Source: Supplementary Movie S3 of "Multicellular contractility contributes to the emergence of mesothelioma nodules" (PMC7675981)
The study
The authors grow human mesothelioma cell lines at high density, film them for days, measure collective cell movement from the images, and test what drugs acting on myosin II activity or on cell division do to it.

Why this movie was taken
It shows an untreated culture of SPC111 cells, a human mesothelioma line, with the movement-tracking method overlaid. Single panel, phase contrast (grey), 10x objective, no fluorescent label. The green dots are not a stain: they are computed virtual tracer particles, placed on a regular grid over the first frame and then moved with the local image displacement (optical flow) estimated between consecutive images. The grid does not cover the outer margin of the field. Images were collected every 10 min; the movie has 58 frames, and the printed clock runs from 0 to 209 h (about 9 days). Scale bar 100 µm.

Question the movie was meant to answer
How do cells in a dense, untreated culture move over several days, and does the spatial distribution of the tracers change?

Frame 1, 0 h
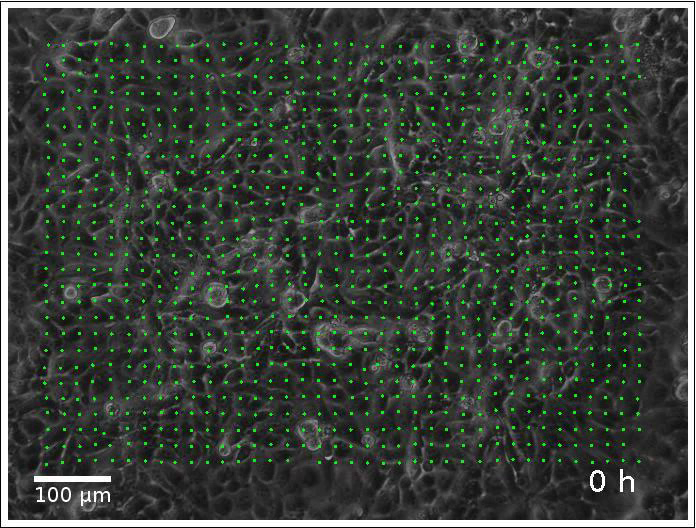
SPC111 mesothelioma cells, tumour cells of the mesothelial lineage, have packed into a continuous sheet with no clear bare substrate inside the field. In dense sheets generally, each cell grips the dish through focal adhesions and its neighbours through cell-cell contacts, while actin protrusion and myosin II contraction generate traction and tension. A cell that crawls, divides or contracts therefore displaces those around it, and division keeps adding cells to an already full layer. The experiment asks whether these forces leave the untreated layer jostling in place, make it stream, or gather it into some regions at the expense of others.

Most cells here are polygonal and tightly apposed, interspersed with elongated, spindle-like ones. Scattered round, phase-bright cells could be in mitosis, dying or loosely attached on top; a single frame cannot separate these. Brighter, textured patches probably mark places where cells are thicker or overlapping, so the layer may not be a perfect monolayer.

The tracers still form an almost even grid, with slight irregularities beside a few round cells, so this is the reference state. Later crowding of tracers would suggest local convergence of the tissue, and thinning would suggest spreading; tracer density does not count cells.

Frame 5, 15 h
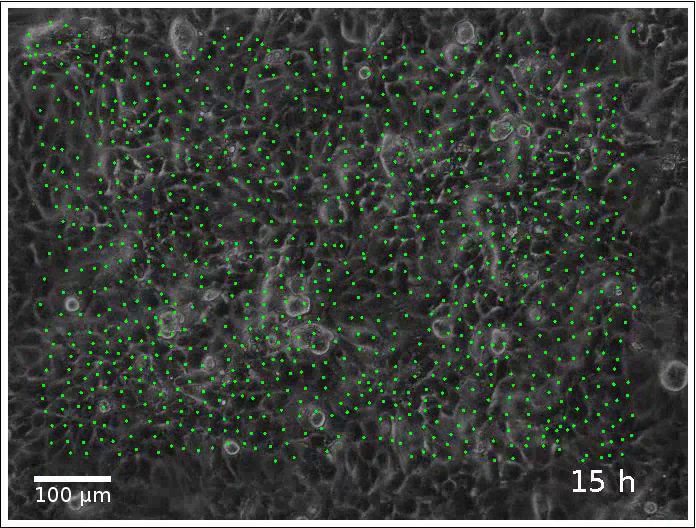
The cells of the full layer keep moving without flowing as one body. Over 15 h the tracer grid loses its regularity gradually, neighbouring rows and columns bending in different directions, while its outer limits stay nearly in place. Most tracers shift by less than one grid spacing (median about 13 µm against 21 µm), and only about a tenth by more than 27 µm, which amounts to roughly 1 µm per hour. Cells are therefore probably pulling on one another locally, with actomyosin traction, protrusion and division as candidate sources.

Small uneven patches are appearing. Tracers have been drawn outward toward a textured, probably thickened patch in the upper-left corner, and others line up along a ridge of elongated cells beside the round cells left of centre. These are early, local convergences; overall the tracers remain almost as evenly spread as at the start.

Several round cells persist throughout, far longer than a typical mitosis of about an hour, so these are more likely loosely attached, dying or enlarged cells. One travels about 70 µm toward the lower left, while the tracers around it move only about 30 µm that way, so it is probably partly carried and partly sliding over the layer.

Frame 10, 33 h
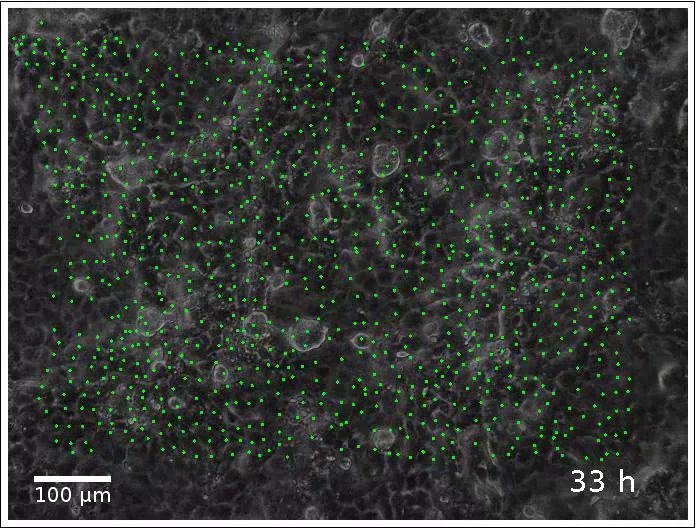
The sheet is remodelling locally: cells converge in some places and spread in others, and the sites of convergence shift. Tracers crowd further into the upper-left corner, which now holds about twice its initial number, at the lower left, and in a granular patch at the upper right; a new oblique band of thickened cells forms in the upper left. The ridge right of centre stays sharp until about 22 h, then blurs into a broader patch, and the one left of centre also fades, so early ridges are not yet lasting aggregates. Between patches, as in the centre, cells look flatter and more polygonal and tracers are slightly sparser, as expected if neighbours pull material away. Averaged over the field the tracers are scarcely more uneven than at 0 h, so this is still mostly local shuffling. Contractile pulling, crawling or uneven division could all contribute. The grid's right and lower limits remain nearly in place, arguing against a sheet-wide flow.

Large round cells still persist. One moves about 50 µm leftward, mostly by 22 h, while its larger neighbour barely moves, so they do not share one drift. Another becomes rounder and sharply outlined with vesicle-like contents, possibly vacuolated, degenerating or a tight cell cluster.

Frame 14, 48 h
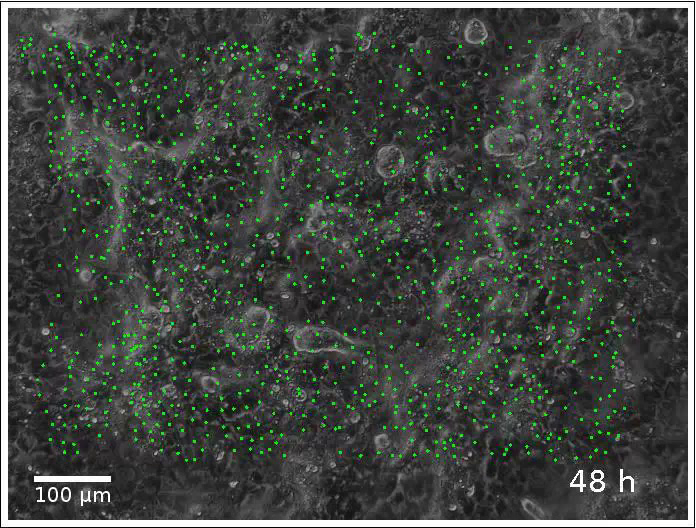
The sheet is now organising into connected bands of thickened cells around flatter polygonal patches, and convergence is becoming persistent: for the first time the tracers are clearly more uneven than the starting grid. In the upper left, cells around the large round body gather by about 40 h into a branched ridge with a stem running downward, and it sharpens by 48 h. On the right, a broad diagonal band consolidates between lower centre and upper right. Tracers crowd most at the lower left (about 1.6 times their initial density) and in the upper part of this band, but only slightly along the ridge's stem or the lower end of the band, so thickening and tracer density do not match everywhere. Contractile tension along aligned cells probably helps draw neighbours in; crawling or local proliferation could also contribute.

Left of centre, a large round body and its small neighbour become linked by a thin bridge by 40 h; by 48 h a single tapered outline occupies their place. Fusion, engulfment or loss of the small one are all possible. Small bright bodies multiply, mostly after 44 h, perhaps shed or dying cells, though focus or a medium change could contribute.

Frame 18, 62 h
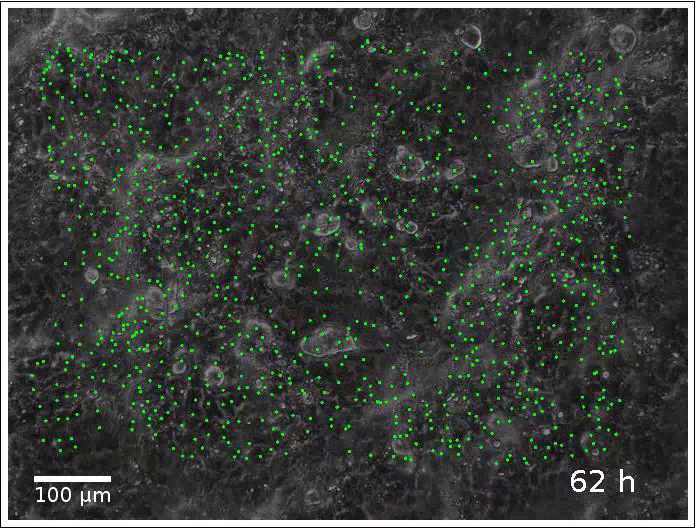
The sheet is consolidating its thickened cells into fewer, broader bands, so the network coarsens while convergence continues. On the right, the diagonal band becomes more continuous by 55 h and holds to 62 h. Tracers crowd along its upper and middle parts but hardly at its lower end, while the flatter tissue just left of it stays sparse, consistent with cells being drawn into the band.

The upper-left ridge is less stable: its branch and stem merge into an arc by 59 h, then soften into a diffuse band. Tracers now gather moderately along the former stem, so convergence there partly catches up with the thickening. A separate vertical ridge to its right fades by 62 h, while a broad oblique band forms toward the left margin. Sharp ridges may therefore be transient lines of tension or alignment that relax as neighbours move in or bands merge; phase contrast cannot measure that tension.

The tapered body keeps a single outline for 14 h but shortens as its tail shrinks, suggesting a stable structure rather than a brief contact. Its origin remains unresolved.

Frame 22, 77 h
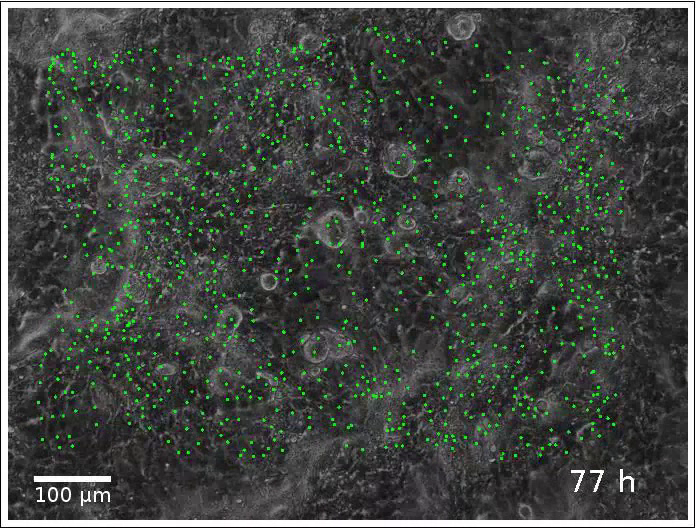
The sheet keeps redistributing its thickened cells: the left side gathers into a new connected ridge while the right-hand band relaxes. On the left, cells sharpen into an arc by 66 h, which becomes a rim around an oval, textured patch by 73 h. By 77 h a ridge runs down from it toward a bright band at the left margin. Tracers crowd near its lower part, consistent with cells being drawn in, probably by actomyosin tension along aligned cells.

The diagonal band stays distinct until 70 h, then blurs into a broad textured zone where tracers remain crowded. Losing a sharp ridge therefore need not mean that its cells disperse, and the consolidation reported at 62 h was not lasting in form. Between the two sides the centre thins: by 70-73 h a curved rim beside a round body borders a small, smooth flat patch there.

The body with the tapered outline now shows two rounded compartments, weakening simple loss of the small partner; vacuolation or a cell cluster remain possible. Left of centre, a cell keeps its place and a rounded form through the whole interval, blurring at 66 h and sharply outlined from 70 h, far too long for a typical mitosis.

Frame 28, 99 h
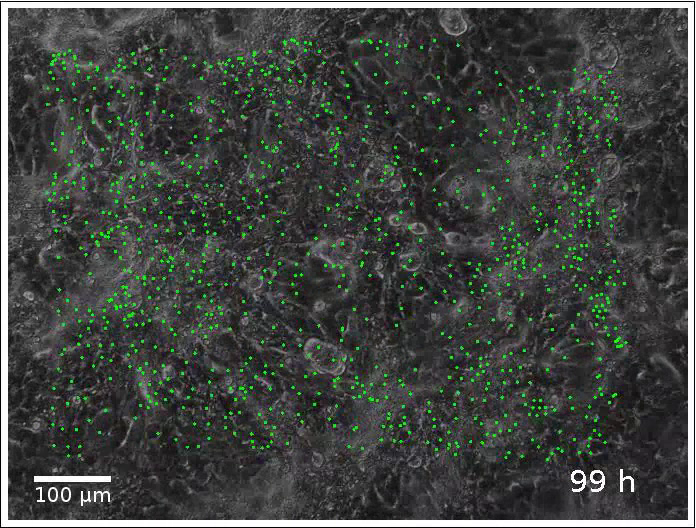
The sheet keeps trading sharp ridges for broader textured zones, while flat, tracer-poor regions persist between them, and the contrast between the two grows. The left-hand ridge stays distinct until about 92 h, then softens into a diffuse patch by 99 h, yet tracers remain crowded there at more than twice their initial density. This repeats what the right-hand band did and suggests that convergence outlasts the sharp ridge. Tracers also crowd along the right side of the grid while the upper right-centre thins, so material has probably shifted there locally.

Left of centre, the smooth, flattened patch beside a large round body becomes clearer by 88-92 h and persists to 99 h. Elongated cells now lie around its lower side, possibly aligned by tension or by crawling; cell spreading could also flatten the patch.

The large round body in the upper centre loses its smooth rim and becomes lobed from 84 h, while the two-compartment body becomes a compact, multi-lobed one. Both changes fit cell clusters or vacuolated, degenerating cells better than mitosis, but phase contrast cannot decide between them.

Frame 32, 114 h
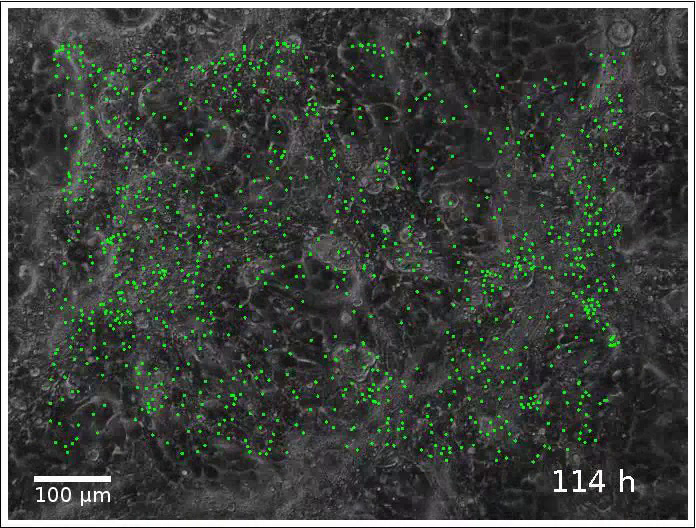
The sheet keeps gathering material into textured zones, now chiefly two, one on each side of the field, where tracers exceed twice their initial density; the tracers become more uneven faster than before. In the upper left, cells draw into a sharp vertical ridge by 106 h that borders a patch of polygonal cells on its outer side. It stays distinct to 114 h, with tracers collecting at both its ends and the grid's left limit shifting about 10 µm inward. Below and to its right, the diffuse granular patch remains tracer-rich, supporting the idea that convergence outlasts sharp ridges. The upper right-centre thins, and cells around the patches show flat, polygonal outlines. Actomyosin tension probably contributes, but crawling or uneven proliferation could too.

The smooth central patch enlarges by 106 h, then shrinks and breaks into smaller polygonal outlines by 114 h, so local flattening is reversible, perhaps as neighbours move in.

The compact multi-lobed body below it becomes rougher and shifts about 40 µm rightward, mostly after 99 h, still fitting a cell cluster or degenerating cells.

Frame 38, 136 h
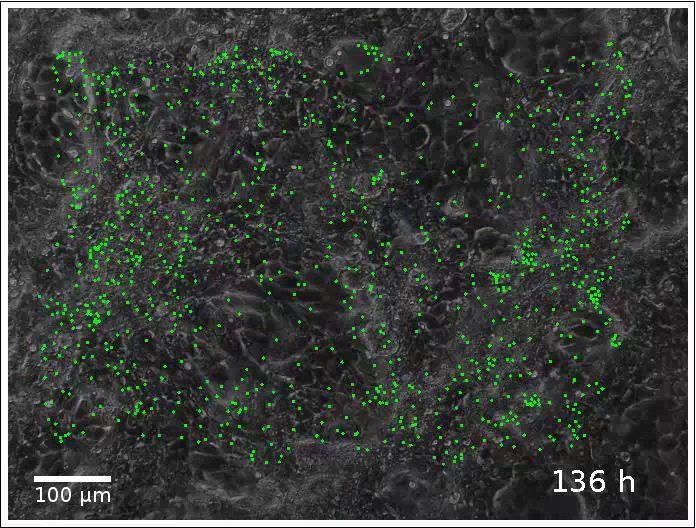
The sheet is opening a broad flat region left of and below the centre while neighbouring textured zones hold their material. From about 121 h, cells there become visibly larger and elongated, many lying obliquely. By 132-136 h they form a connected patch about 200 µm across that has lost about a third of its tracers since 114 h. Tracers stay crowded in the granular zone to its left, whose limit bulges slightly outward, and along its lower border, so material is probably displaced or pulled outward as these cells stretch. Tension from thickened zones or active spreading could each do this; phase contrast cannot separate them.

The smooth central patch was therefore not simply closing at 114 h: it gains a sharp curved right rim at 117-128 h, which fades as its cells join this wider flat region.

The upper-left ridge blurs at 117-121 h but resharpens from 125 h in the same place, so a ridge can soften without dissolving; flat polygonal cells become clearer on its outer side. The multi-lobed body rounds up by 121 h and stays in place; by 136 h its outline is faint against the adjacent textured band, probably partly covered or blurred rather than gone.

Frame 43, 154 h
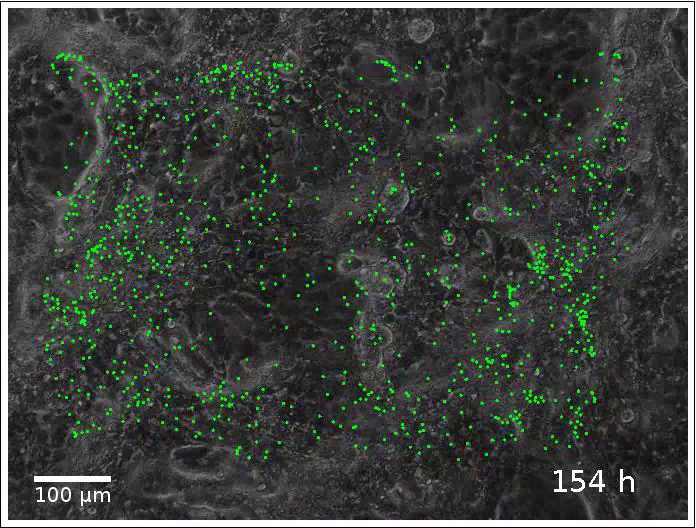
The sheet is now segregating more clearly into flat, tracer-poor patches with defined rims and thickened zones that retain material. In the upper left, the ridge sharpens into a smooth arc that bows toward the centre and, by 143-150 h, continues around the lower side of the polygonal cells outside it, which occupy more area and become a rounded domain. Tracers line its upper end, so this long-lived ridge now resembles a boundary, probably under tension from actomyosin or pushed by spreading cells.

The flat region left of centre persists as a rounded patch; its lower rim sharpens by 150 h and softens by 154 h, with tracers gathered there. In the upper right, cells flatten too and tracers retreat downward and toward the right-hand band. Not every opening lasts: a small one at the lower right closes by 147 h, and by 154 h neighbouring tracers have shifted nearly 30 µm, mainly inward, consistent with local contraction.

Lobed round bodies stand out along the central band from 139-143 h. The lower one reappears at nearly the same place as the body that had become faint, so it is probably the same cluster or vacuolated cell.

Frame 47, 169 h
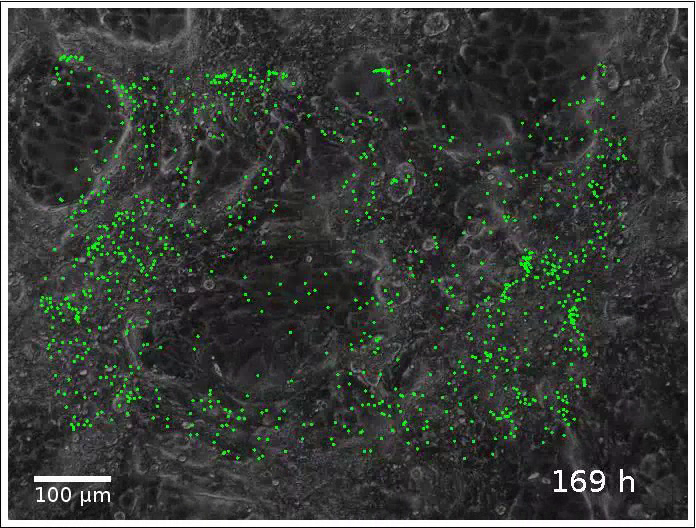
The sheet is sorting further into rounded, flat domains of polygonal cells separated by narrower thickened zones. In the upper left, the arc moves about 30 µm toward the centre, so the domain it already enclosed grows and becomes nearly round within the field. A second flat patch just above it, at the field's upper edge, shows clear polygonal cells and a smooth rim from 158 h. Bowing away from the flat cells fits spreading from within, but pulling by the thickened tissue outside would look the same.

The flat region left of centre widens to roughly 300 µm, its interior keeping few tracers while they remain crowded around it; its lower rim is sharpest at 158 h, then softens. Between these two domains, a smaller rounded patch forms by 165 h, then by 169 h is crossed by oblique, elongated cells beside a tracer-lined ridge, probably squeezed or stretched by its neighbours.

The right-hand tracers stay crowded and the grid's right limit shifts about 10 µm inward, while the central band's lobed bodies become harder to follow.

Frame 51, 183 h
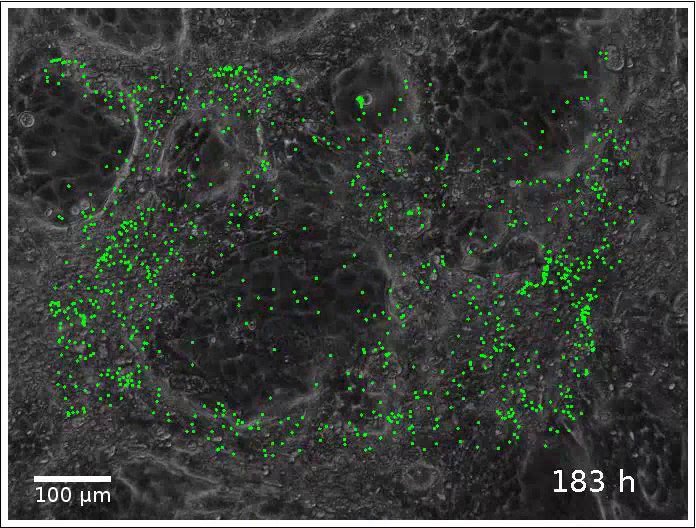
The sheet is rounding up its flat domains and giving them continuous rims. Left of centre, the large domain, about 320 µm across, gains a smooth right rim and a sharper lower rim by 180-183 h, while many of its elongated cells give way to polygonal outlines. This fits tension evening out within the domain, or growth and rearrangement filling it. The upper-left domain also expands, its arc bowing roughly 15 µm further inward and its lower rim moving down; about half of that shift is shared by the whole field.

The patch squeezed between them is rimmed again from 172-176 h and opens into an oval about 100 µm across by 183 h. Right of centre, another opening forms from 172 h beside a dense tracer ridge, which shifts about 25 µm outward, more than the field-wide shift. The upper-right cells flatten over a wider area as tracers retreat to its borders.

In the upper centre, a smooth domain rounds up to about 100 µm by 176-180 h. Tracers at its edge bunch onto a small round body by 180 h, probably following a loose cell or debris rather than converging tissue.

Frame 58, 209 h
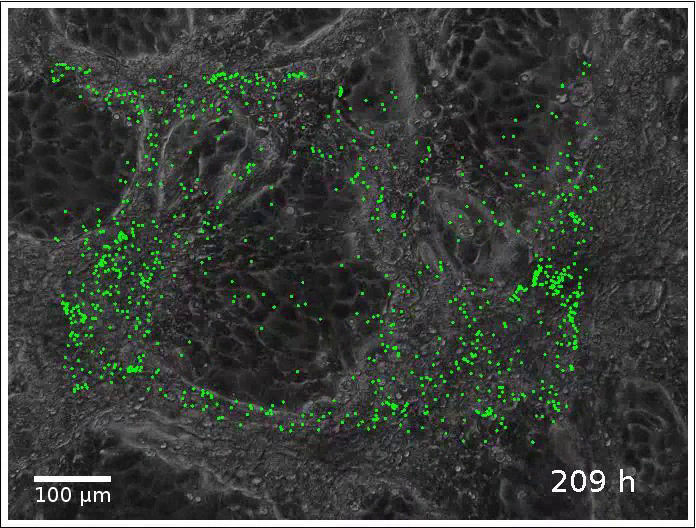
The sheet ends as flat, polygonal-celled domains held between thickened bands, so the initially even tracer grid has become strongly patchy: half of the tracers now lie in about a sixth of the grid area. In the large domain left of centre, tracers near the middle move only about 10 µm over these 26 h, half the typical shift elsewhere, while polygonal outlines sharpen and the flat area extends upward. The cells there have probably reached a near-balance of forces, with remodelling mainly at the borders.

The surroundings still move: the grid's right limit shifts about 20-40 µm inward and its lower limit about 10-30 µm upward. Contraction of the bands could pull this tissue in, or flat domains widening beyond the lower margin could push it.

The squeezed oval between the two left domains is clearest at 187-191 h, then is crossed again by oblique ridges from 198 h, suggesting repeated compression or shear. The upper-centre domain splits into compartments by 198 h, regains a rounded outline at 202 h and is smaller by 209 h. The right-of-centre opening becomes a lens of curved, elongated cells around round bodies, and its tracer ridge partly moves back. Segregation therefore persists while small domains remain unstable; this untreated movie alone cannot separate myosin contraction from proliferation.

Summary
SPC111 cells begin as a full sheet of polygonal and elongated cells, in which any cell that crawls, contracts or divides displaces its neighbours. Over the first 33 h, cells shuffle locally by about 1 µm per hour, early convergence sites come and go, and the tracers stay almost evenly spread. By 48 h, thickened tissue forms connected bands around flatter patches. From 62 to 114 h the bands sharpen, blur and re-form, but tracers often stay crowded after a ridge softens, so convergence outlasts ridge shape. From about 121 h, broad flat regions open, and by 143-183 h they become rounded domains of polygonal cells with smooth rims. At 209 h, a domain about 320 µm across left of centre is nearly still inside, while the bands around it hold most tracers and parts of the surroundings still move. The culture is thus aggregating: cells pile into dense multicellular zones, which the study's movie legends call nodules, and leave flat layers between. Actomyosin tension probably contributes, but cell spreading, crawling and uneven proliferation remain possible.

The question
The movie answers both parts clearly for this field. Cells move without one common drift: they converge in some regions and leave others, slowly and over days. The tracer distribution changes from an even grid to dense bands and sparse domains. The coefficient of variation of tracer density in 50 µm squares is 0.27 at 0 h, 0.30 at 33 h, 0.38 at 48 h, 0.56 at 99 h, 0.84 at 154 h and 1.10 at 209 h. Tracer density is unrelated to tissue brightness at 0 h but follows the bright, thickened zones later (rank correlation 0.4-0.7 from 48 h). The outline of the tracer field also shrinks slowly after the first day, and faster at the end. Three limits remain: this is one field of one line, tracers report accumulated displacement rather than cell number and may drift over nine days, and an untreated culture cannot show whether myosin II or division drives the pattern. In the companion field given the ROCK inhibitor Y27632 (47-140 h), unevenness rose more slowly (0.61 against 0.73 at 143 h) and then caught up after washout (1.01 against 1.10 at 209 h). This supports a part for myosin II activity, slowing aggregation rather than abolishing it in that field.

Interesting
1. Flat domains may be spreading cells, a lower layer exposed as overlying tissue retracts, or sheet lifted by fluid. Their smooth, rounded rims are clear (143-209 h); the cause is uncertain. Confocal stacks with membrane and nuclear labels would show layering, cell area and any fluid beneath.

2. The upper-left ridge stays in place from 106 h, softening only at 117-121 h, and becomes a curved boundary, whereas most early ridges fade within a day or so. It could be a supracellular tension cable or tissue pushed aside by the domain. I am confident it persists, unsure about tension. Laser cutting with myosin reporters, and local blebbistatin, would separate these.

3. Large round bodies persist for many hours, some becoming lobed or multi-compartmented, far longer than ordinary mitosis. They could be cell clusters, cell-in-cell structures or vacuolated, dying cells; confidence in any one is low. Mixed two-colour cultures with nuclear and viability dyes would distinguish them.

